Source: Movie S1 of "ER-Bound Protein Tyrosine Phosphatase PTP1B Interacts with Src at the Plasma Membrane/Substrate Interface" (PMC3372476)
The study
PTP1B is anchored to the cytosolic face of the endoplasmic reticulum (ER). Src, one of its substrates, is found in the cytosol, on endosomes and at the plasma membrane. The authors use bimolecular fluorescence complementation (BiFC) to ask where in intact cells the two proteins interact, and which parts of them are needed.

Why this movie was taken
It follows the BiFC signal over time in living CHO-K1 cells co-transfected a day earlier with YC-PTP1BDA (substrate-trapping D181A mutant) and Src-YN. Each protein carries one non-fluorescent fragment of YFP; fluorescence (white on black) appears where the fragments have been brought together. BiFC does not report complex formation in real time. Single panel, wide-field, 60x objective, 37°C, one image every 30 s for 10 min in total. White arrows in some frames were added by the authors. No clock or scale bar is visible in the frames supplied; the field size is not stated. Related still images were sharpened and contrast-stretched; the movie probably was too.

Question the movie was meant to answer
How is the BiFC signal arranged, and how do its position, shape and brightness behave over several minutes?

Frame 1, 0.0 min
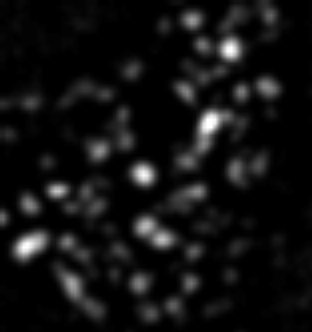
PTP1B sits on the ER by its C-terminal tail, with its catalytic domain facing the cytosol, while Src attaches to the plasma membrane and endosomes through its lipid-modified N-terminus. They can therefore meet only where ER lies close to a Src-bearing membrane, or where Src reaches the ER from the cytosol. From other work, PTP1B can remove the inhibitory phosphate on Src's C-terminal tail and so activate it. The D181A mutant still binds phosphorylated substrate but barely turns it over, which prolongs the encounter and lets the YFP fragments join. Because rejoined YFP is essentially irreversible in most BiFC systems, signal marks complexes accumulated since transfection, including any that have moved since forming; the movie can test whether they stay put.

At the start, the complexes are concentrated in dozens of separate puncta, rather than spread along a continuous ER network or cell edge. Their brightness varies widely, so some sites probably hold many more complexes than others. Several are elongated, paired or joined in short curved chains, perhaps neighbouring sites that wide-field optics cannot separate, or complexes along an ER tubule. Contrast stretching may hide weaker reticular signal, and without a membrane marker the puncta could be ER–plasma membrane contacts, ER–endosome contacts or vesicles.

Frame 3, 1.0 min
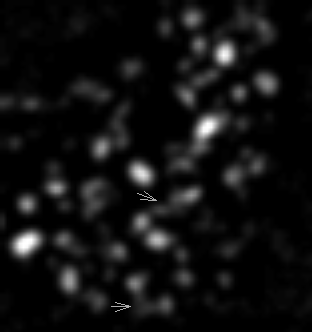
The strongest complex-rich sites hold their places while fainter material around them rearranges. Over this minute the brightest puncta keep nearly the same neighbours and shift by less than their own width, which suggests tethering or confinement; freely transported endosomes often travel micrometres in that time. Some shapes do change: near one edge of the cluster, a long streak contracts into a compact oval, separating from its neighbour.

At the authors' arrows, dim strands bridge puncta. One runs from an elongated site toward a close pair and is seen at both 0.5 and 1.0 min, while a fainter arc from the same site toward dim puncta on its other side, present at 0.5 min, has parted by 1.0; below, a once-distinct punctum fades into a weak link with the next. Such strands fit complexes spreading along ER tubules, which in other cells remodel within seconds, so the ER may connect these sites. Because BiFC is nearly irreversible, fading here probably means redistribution, focus drift or bleaching rather than complexes falling apart. Tubular endosomes remain possible without an ER marker.

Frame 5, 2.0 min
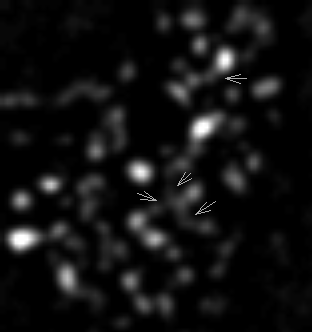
The complexes spread and regroup along thin strands between sites, most clearly where the dim bridge seen earlier becomes a continuous rod at 1.5 min. By 2.0 min the rod has broken up, leaving a bright bead at one end and faint arms at the arrows, one reaching toward a punctum that has become visible. This branching resembles an ER three-way junction and favours the ER reading over separate vesicles, though a tubular endosome could also branch. Either complexes slide along the membrane or the tubule itself bends and shifts in focus.

At the upper arrow, a short streak likewise resolves into a bead linked to the bright punctum beside it. Near the lower edge, the punctum that had faded is distinct again, supporting redistribution or focus change over lasting loss. The brightest sites persist; several on one side drift slightly together, suggesting a shared support moves rather than each travelling independently.

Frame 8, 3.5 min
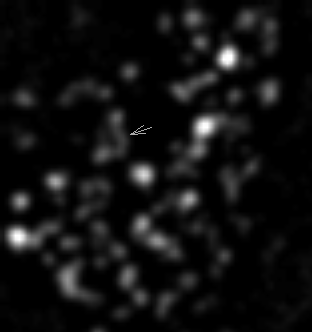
The complex-rich sites act as lasting anchors while the thin membrane between them is reshaped. The brightest puncta keep their neighbours, but links form and part within one or two 30 s intervals. The upper strand separates from its bright punctum by 2.5 min, then becomes a continuous rod joined to the elongated site by 3.5 min. On that punctum's other side a hooked strand draws back at the arrows (2.5 and 3.0 min) and by 3.5 min is left as beads. The bright site beside the dark central gap is linked to a neighbouring punctum by a faint arc at 3.0 and 3.5 min, and the curved tail of the oval near the lower edge, faint at 2.5 min, fills in.

At the arrow across the gap, a streak and a punctum have joined by 2.5 min, and by 3.5 min their arms enclose a small dim centre. A loop like this fits ER tubules fusing into a polygon, though the rim of an enlarged endosome could look similar. The earlier three-armed figure has reduced to a compact bead with one clear arm, so it is weaker evidence for a stable ER junction. Probably complexes slide along tubules that also move, with focus shifts contributing.

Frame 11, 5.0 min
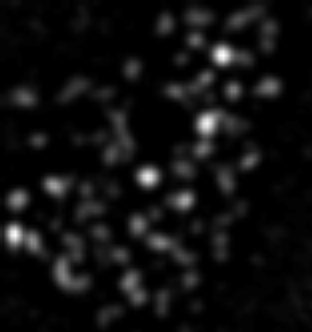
The complexes keep their strong anchor sites while the thinner structures bend, change partners and break up. The loop I read as a possible ER polygon did not last: its base parted into two legs by 4.0 min, closed again only faintly at 4.5, and by 5.0 min it is mainly a rod, forked at the top, beside a punctum. That weakens the case for a stable polygon, and for an enlarged endosome, but fits moving tubules; in other cells ER loops shrink and close as tension pulls their junctions together (PMC11494354).

Beside the bright site at the cluster's edge, the side arm first points one way, forks at 4.0 min, then remains mainly as a separate oval pointing the other way, as if a branch were exchanged. Nearby, the curved site rounds into a C by 4.5 min, then loses its upper hook and outer tail, while the adjacent punctum lengthens toward it. It could be a bent ER tubule, or ER partly wrapping an endosome, where PTP1B is known to meet substrates in other cells (PMC6195632). The upper rod also breaks into pieces, suggesting complexes collect unevenly along membrane.

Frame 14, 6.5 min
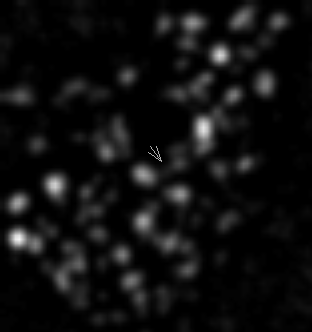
Even the anchor sites now change shape and brightness, while largely keeping their places. The bright central site dims steadily from 5.0 min, losing about a quarter of its displayed signal, and becomes oval by 6.5 min, when a faint strand at the arrow links it toward the dim pair beside it. Complexes may be spreading into a tubule, but the strand is too faint to account for the loss, and the bright site near the upper edge dims by as much with a sharp step at 6.0 min. Another site, nearer the opposite edge, draws in its side arm and becomes rounder and about a third brighter, so uniform bleaching cannot explain everything; focus shifts still could contribute.

The brightest site beside the dark central gap lengthens toward the punctum below until the two look continuous. The C-shaped site loses its foot by 6.0 min and joins its neighbour in a branched rod, weakening the wrapped-endosome reading and favouring a bending tubule. Below the central site, puncta and faint arms partly enclose a dark space, perhaps another transient ER polygon.

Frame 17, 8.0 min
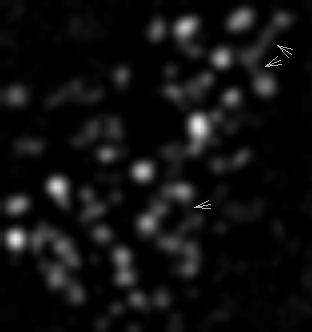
The complexes now outline a branched membrane path joining separate anchor sites. Near the cluster's outer corner, isolated faint beads at 6.5 min line up into a chain by 7.0, and by 8.0 min form a continuous strand at the arrows, with a short branch toward the oval site. From 7.0 to 8.0 min the beads dim while the strand between them holds its brightness, so the signal evens out along the path instead of simply filling it. The strand runs close to where the hooked strand drew back around 3.0 min. This fits complexes spreading along an ER tubule with a three-way junction, or a tubule moving in focus. It favours ER over independent vesicles, though without an ER marker a tubular endosome remains possible.

On the opposite side, the brightest anchor's small companion separates from it and joins an arch with part of the former branched rod, so partners change while the anchor stays. The possible polygon below the central site has lasted 1.5 min, though its rim still gaps at the arrow. The central site is rounder and its faint link has gone, but it regains only about a tenth of its 6.5 min brightness and stays a fifth below 5.0 min. Focus may explain that small rise; most of the earlier dimming persists.

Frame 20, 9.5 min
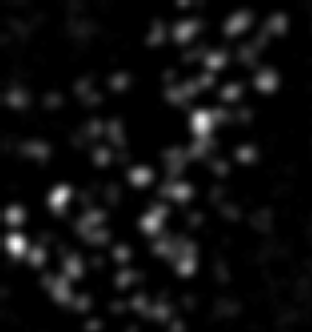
Complexes keep their strong anchor positions, while the membrane linking them goes on exchanging partners and some anchors fade: the central and upper-edge sites each lose about another 15% of their displayed signal. The anchor beside the dark central gap joins a strand above it at 8.5 min and has arms to two neighbours at 9.0. By 9.5 min the first link has thinned and a broader bridge runs below toward the dim patch. The arch beside the brightest site breaks at its crown, leaving its ends as compact beads. Nearby, a faint small ring closes at 9.0 min and has opened by 9.5, as the streak below it fuses with a punctum into a C. Probably tubules retract and reconnect, with complexes gathering at their ends or bends.

The outer strand gaps at 8.5 min but is continuous again afterwards, now without a clear branch to the oval. The possible polygon opens as its side rim fades after 8.5 min, so it too was short-lived. Anchors near the brightest site drift together, by nearly half a spot width, while the gap-side anchor shifts slightly the other way and the upper sites hardly move as a group; stage drift alone cannot explain this. Tethering to slowly moving ER fits, but without a membrane marker neither ER identity nor contact sites are proved.

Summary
PTP1B, anchored in the ER with its catalytic domain facing the cytosol, can meet Src only where Src-bearing membrane lies nearby or Src reaches it from the cytosol. The D181A mutant holds its substrate longer, so the YFP fragments can join; the signal maps complexes accumulated since transfection, wherever they have since moved.

At 0 min the complexes occupy dozens of puncta of unequal brightness, with some elongated or chained. Most of the strongest sites hold their neighbourhood to 9.5 min, while the thinner links change within one or two 30 s intervals. A central bridge becomes a rod at 1.5 min and a three-armed figure at 2.0 min, then reduces to a compact bead. A small loop, clear by 3.5 min, breaks up by 5.0, a curved site forms a C by 4.5, and beads along the outer corner even out into a strand by 8.0. Probably complexes gather at tethered or confined sites and spread along moving ER tubules, although tubular endosomes and focus shifts also fit. In fibroblasts the trapping mutant alone diffuses in the ER at about 0.07 µm²/s, with about a quarter immobile (PMC3360045). If the complexes here were as mobile, free ones could spread micrometres between frames, so puncta lasting minutes suggest confinement.

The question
The movie answers this partly. Arrangement is clear: complexes form discrete puncta at 0 min and still do at 9.5, with dim strands joining some of them. Position is also clear: most of the brightest sites drift by about half a spot width or less over 9.5 min, a few by about one, and neighbouring groups drift differently. Shape is dynamic, especially in the links (1.5–2.0, 3.0–4.0 and 6.5–9.5 min). Brightness diverges between sites: the upper-edge site loses over half its displayed signal and the central one about 40%, while another gains about a third and the whole field loses only about 10%. The cause is uncertain, because one wide-field plane and probable contrast stretching leave focus and display as explanations. The movie cannot say which membranes meet, nor, because BiFC is nearly irreversible, whether complexes are forming or separating.

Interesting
1. Beads and strands interconvert, and a route can be reused. Near the outer corner a hooked strand at 0.5–2.5 min is left as beads by 3.5; beads line up along much the same route by 7.0 and form a strand by 8.0. Complexes may redistribute within one continuous tubule, or a tubule may move in and out of focus. Moderate confidence in the change, low in the cause. Test: an ER marker with fast confocal stacks, and photobleaching of one bead to see whether its neighbours refill it.

2. Individual sites diverge in brightness. By 9.5 min the bright site near the upper edge has lost over half its signal, its oval neighbour is almost unchanged, and a site near the opposite edge is about a third brighter. Uniform bleaching cannot explain this; local exchange or depth could. High confidence in the divergence on display, low in the cause. Test: summed z-stack intensity, and photoactivatable BiFC fragments to track transfer.

3. Complexes stay largely out of the dark central gap for the whole movie, although links change around it. An organelle may exclude ER there, or the ER there may lack Src contacts. High confidence in the absence of visible signal, low in its meaning. Test: co-image ER, endosomal, nuclear and plasma-membrane markers.

